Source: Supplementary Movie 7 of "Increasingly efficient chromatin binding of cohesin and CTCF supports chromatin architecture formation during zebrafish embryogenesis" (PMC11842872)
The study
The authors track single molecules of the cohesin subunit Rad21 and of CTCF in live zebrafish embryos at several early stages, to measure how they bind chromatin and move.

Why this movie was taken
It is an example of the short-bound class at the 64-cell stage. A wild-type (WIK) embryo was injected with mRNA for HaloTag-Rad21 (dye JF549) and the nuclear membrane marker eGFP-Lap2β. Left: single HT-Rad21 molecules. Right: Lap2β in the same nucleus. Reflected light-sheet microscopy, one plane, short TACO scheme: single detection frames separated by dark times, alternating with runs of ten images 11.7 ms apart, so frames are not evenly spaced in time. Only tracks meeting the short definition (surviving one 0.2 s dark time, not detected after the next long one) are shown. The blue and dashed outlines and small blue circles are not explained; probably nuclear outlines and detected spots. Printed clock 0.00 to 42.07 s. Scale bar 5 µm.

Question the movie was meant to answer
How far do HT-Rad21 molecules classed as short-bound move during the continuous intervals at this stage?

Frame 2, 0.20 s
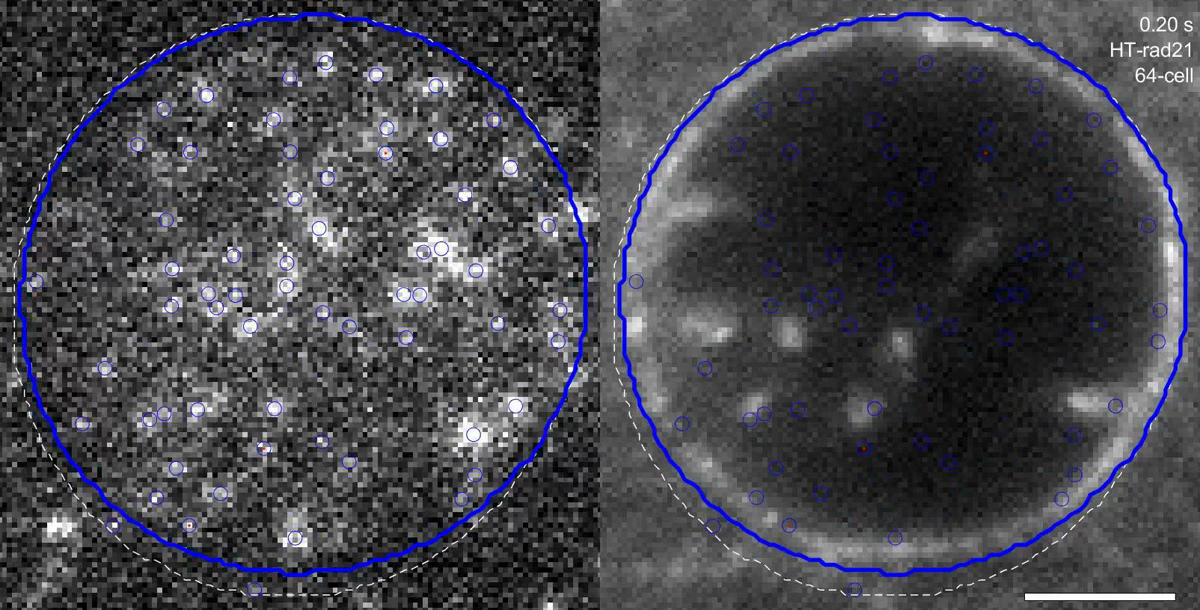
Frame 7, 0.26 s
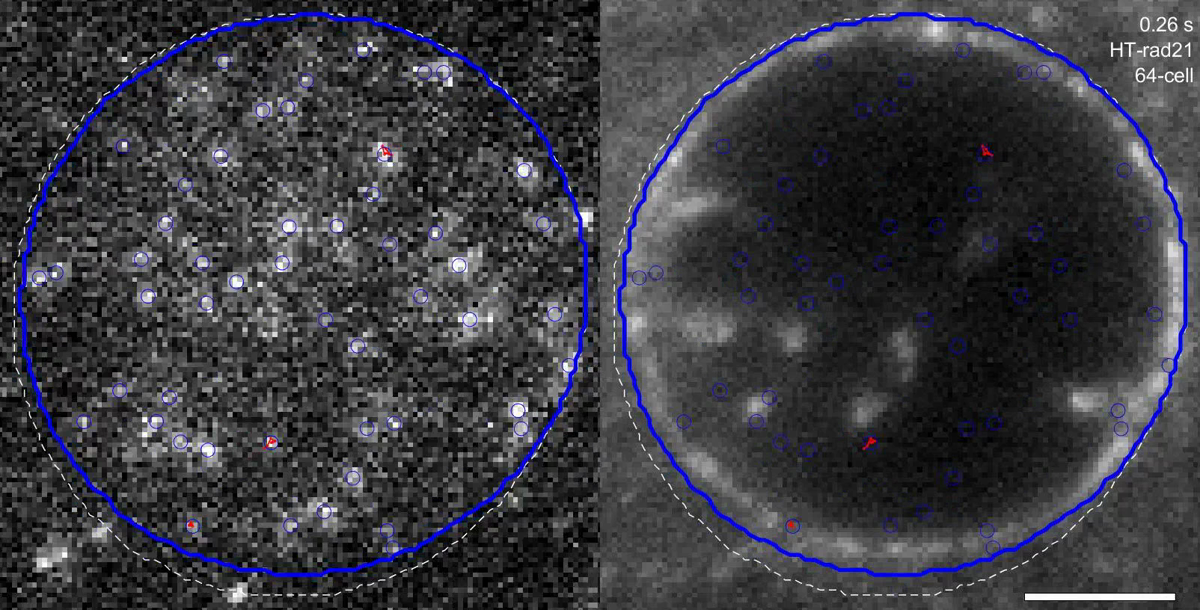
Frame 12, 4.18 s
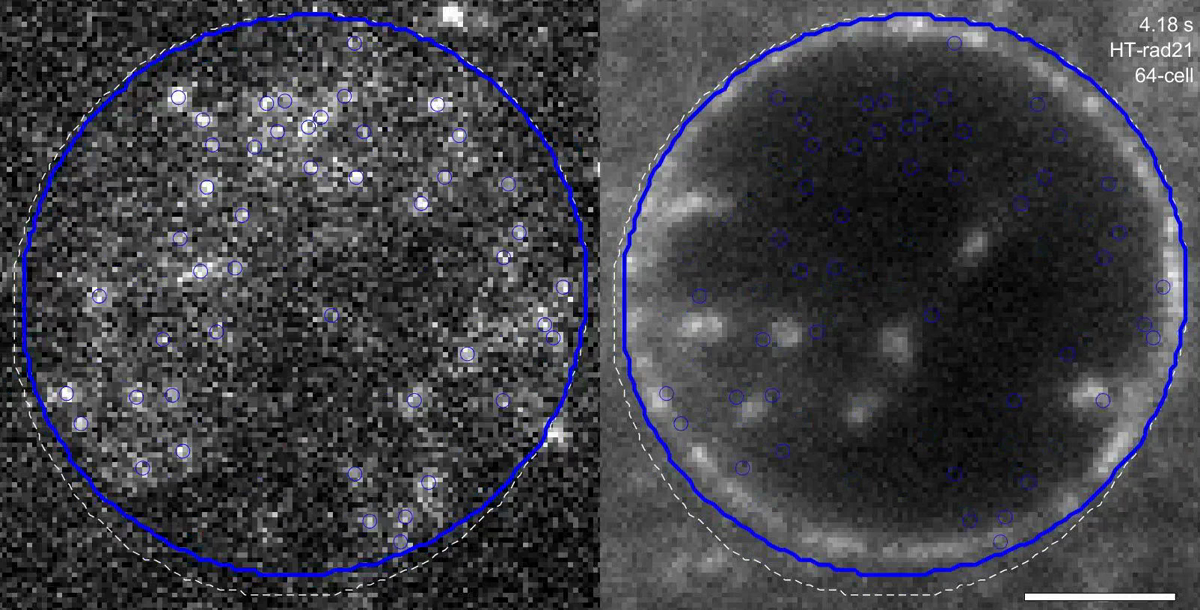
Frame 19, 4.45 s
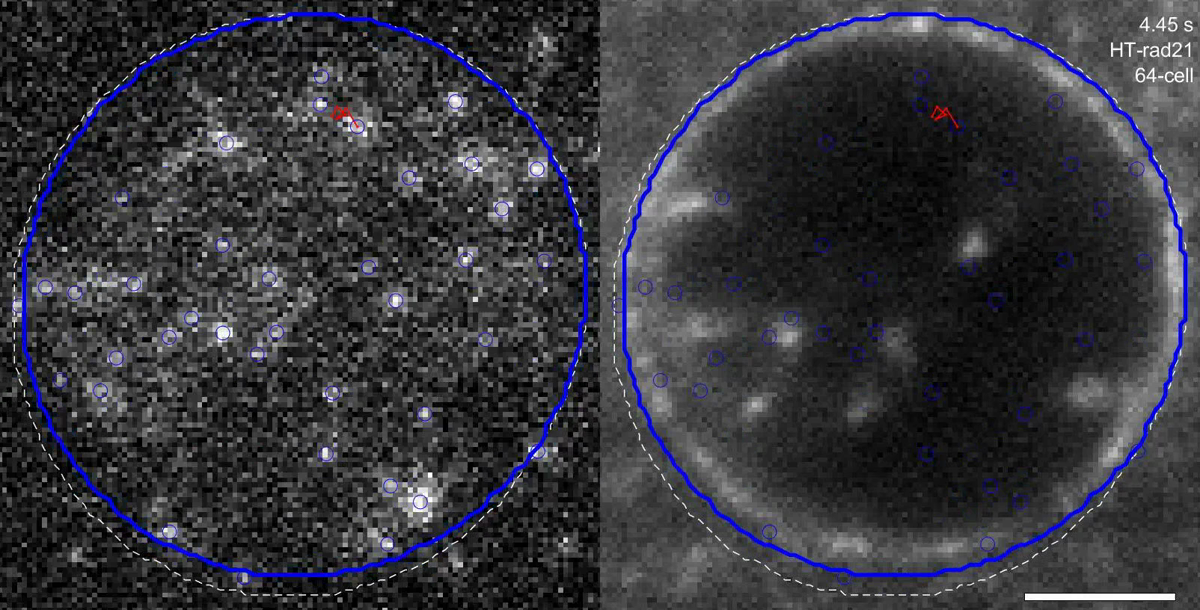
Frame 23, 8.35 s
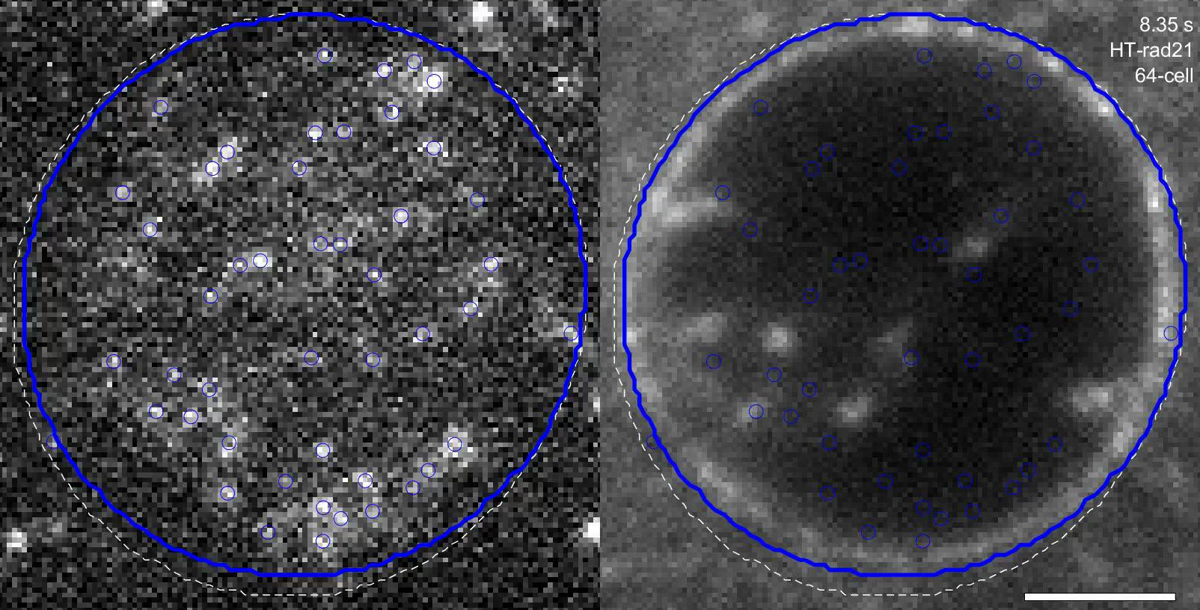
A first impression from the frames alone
Rad21 molecules classed as short-bound mostly spread like free protein instead of jiggling in place. Frames: most selected tracks span about 1 to 1.8 µm in a run of about 0.1 s. Their pooled squared displacement, measured in the earlier notes, keeps rising without a plateau. Only the upper molecule of the first run and the upper-right one at 33.6 s stay local to the end, and the latter takes steps as large as free protein. Knowledge: chromatin-held molecules should level off at a small displacement. Inference: at this stage the 'survives 0.2 s, gone after the long dark time' rule may mainly collect diffusing molecules, or different molecules linked across the gap. Alternatively, Rad21 may have a real loosely engaged state, such as sliding or hopping between nearby sites. Eight tracks in one nucleus cannot decide.

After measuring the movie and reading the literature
Many "short-bound" cohesin tracks may be chance links
In one early zebrafish nucleus, six of eight cohesin tracks labelled "short-bound" wander more than 1 µm in a tenth of a second, as unselected tracks do, and scrambling the frames still yields about five such tracks, so perhaps half are diffusing or wrongly joined molecules, though the count is too small to settle the share.

First the limits: eight tracks in one nucleus, and the deciding controls (more 64-cell nuclei, sparse labelling, HaloTag-NLS) cannot be run here.

Chromatin-held cohesin should jiggle within a small area. The reader saw that most Rad21 molecules drawn as short-bound do not, and that is correct. I recovered the detections from the movie's circles; linking them with the published settings returned the eight drawn tracks, after one missed vertex was added. Six of eight span over 1 µm. Their squared displacement climbs from 0.10 to 1.5 µm² in 105 ms without levelling, like 30 unselected runs in the same nucleus (1.3 µm²), while two molecules that outlasted 4 s stay near 0.02 µm². Mislinks inside runs may inflate the two mobile curves.

The cause is less certain. The rule asks only for a spot within 0.747 µm after 0.2 s. An unrelated spot lies that close 12-33% of the time here, and a molecule at the paper's middle diffusion rate would itself remain in range 41% of the time. With the detection frames rotated or shifted, the pipeline still makes about five short tracks against eight real (range 2-9, P 0.10-0.16). Over all spots, 106 linked against 101±7. The same kind of test finds a large excess at 11.7 ms, so it is not blind.

Several results oppose pure chance. With a 0.25 µm gap limit four of eight tracks remain against 0.8 expected. Pairs within 0.1 µm, and at 0.3-0.4 µm, exceed chance (8 against 2.3; 27 against 14.7). Real counts exceed all ten block-shift nulls. Sparse Movie 1 shows persistence at 0.2 s well above chance (with imperfect detection). One track is motionless for eight frames before two long steps: release, or a lost spot joined to a passer-by. Shield Movie 8 is mixed, three mobile of five.

My inference is that up to four of eight began as real local survivors and about half are diffusing or wrongly joined; a loosely engaged state is not excluded.

The paper partly says this: Fig. 2b shows short-bound jumps near 0.23 µm before genome activation, and the text suggests unspecific interactions or transient confinement. I found no plateau or chance-link control for the class in what I read. The nearest known work, the group's TrackIt paper, warns about density and radius, and the 2018 zebrafish scheme linked within 166 nm. What is new is only this count for one nucleus. Long-bound conclusions are untested. Scrambling all 36 pre-ZGA short movies would decide.

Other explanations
1. Loosely engaged Rad21 (sliding or hopping) as the main cause, ~0.15. For: the Rad21-3x mutant keeps the short fraction; 27 pairs at 0.3-0.4 µm against 14.7 expected. Against: MSD like unselected runs, though that alone cannot exclude a weak interaction.
2. Short binding followed by release within the run, ~0.2 as a contributor. For: one track of 8 sits still for eight frames, then leaves; early jumps average 0.23 µm, late 0.29. Against: one clear case; its last steps of 0.6-0.7 µm are near the linking limit and could join a lost spot to a passing one.
3. All eight chromatin-bound on very mobile chromatin, <0.03: 2 of 2 long survivors in the nucleus stay at 0.03 µm² or less.
4. Nuclear drift, <0.02: those survivors barely move in the same run.
5. Mislinks inside runs inflating the MSD, ~0.4 as a contributor: simulated ten-frame survivors reach 0.58 µm² at 1.35 µm²/s and 1.0 at 2.5 µm²/s, 1.4 only at 4 µm²/s, against 1.5 measured. This also weakens the MSD itself as a measure of true motion, for the 8 and the 30 alike.

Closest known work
Nearest: PMC8096815 (TrackIt, opened): same software; linking errors include mix-up at high density, large radii increase erroneous links, and rates were recovered reliably only up to 0.0025 spots per pixel. With ~0.166 µm pixels (inferred) frame 1 here is ~0.006 and late frames ~0.002-0.003. It treats immobile tracks ending falsely; left as new is the reverse case, moving molecules entering a bound class.
PMC11842872 (source, opened): same data; higher short-bound jumps and an unspecific origin; no chance-link estimate found.
PMC6283880 (2018 ITM in zebrafish, opened): linked within 166 nm; TACO uses 0.747 µm.
PMC5446243 (CTCF/cohesin, mouse cells, opened): free, nonspecific and specific states; ~1 s apparent residence for binding-defective CTCF or Halo-3xNLS; weakly overexpressed Rad21 mostly free. No chance-link test.
PMC5907143 (not opened, abstract only): linking errors inevitable when diffusion is fast for the density.

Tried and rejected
Block-shifted detection frames as the main null: spot numbers differ between blocks, so support only; it went against pure chance (real count above all ten shifts). Drift: rejected by near-still survivors. Movies 5 and 6: I guessed run starts and took all runs, not only long-class; most are local but some are mobile (Movie 5, pooled exponent 0.39 in the first run and one later run at 1.40; Movie 6 first run 0.94), so they are not a clean bound reference. Movie 8 mirror null: chance hits 9 of 15 for the five short runs, but it also hits the eight survivors at least once in 7 of 8, so it is uninformative there. Movie 1: coloured tracks disturb detection; 22 runs give MSD 0.08 to 0.94 µm², qualitative only. Searches 19-21, 32-34, 39, 40 gave no paper on chance links creating a short-bound class; titles and abstracts only.

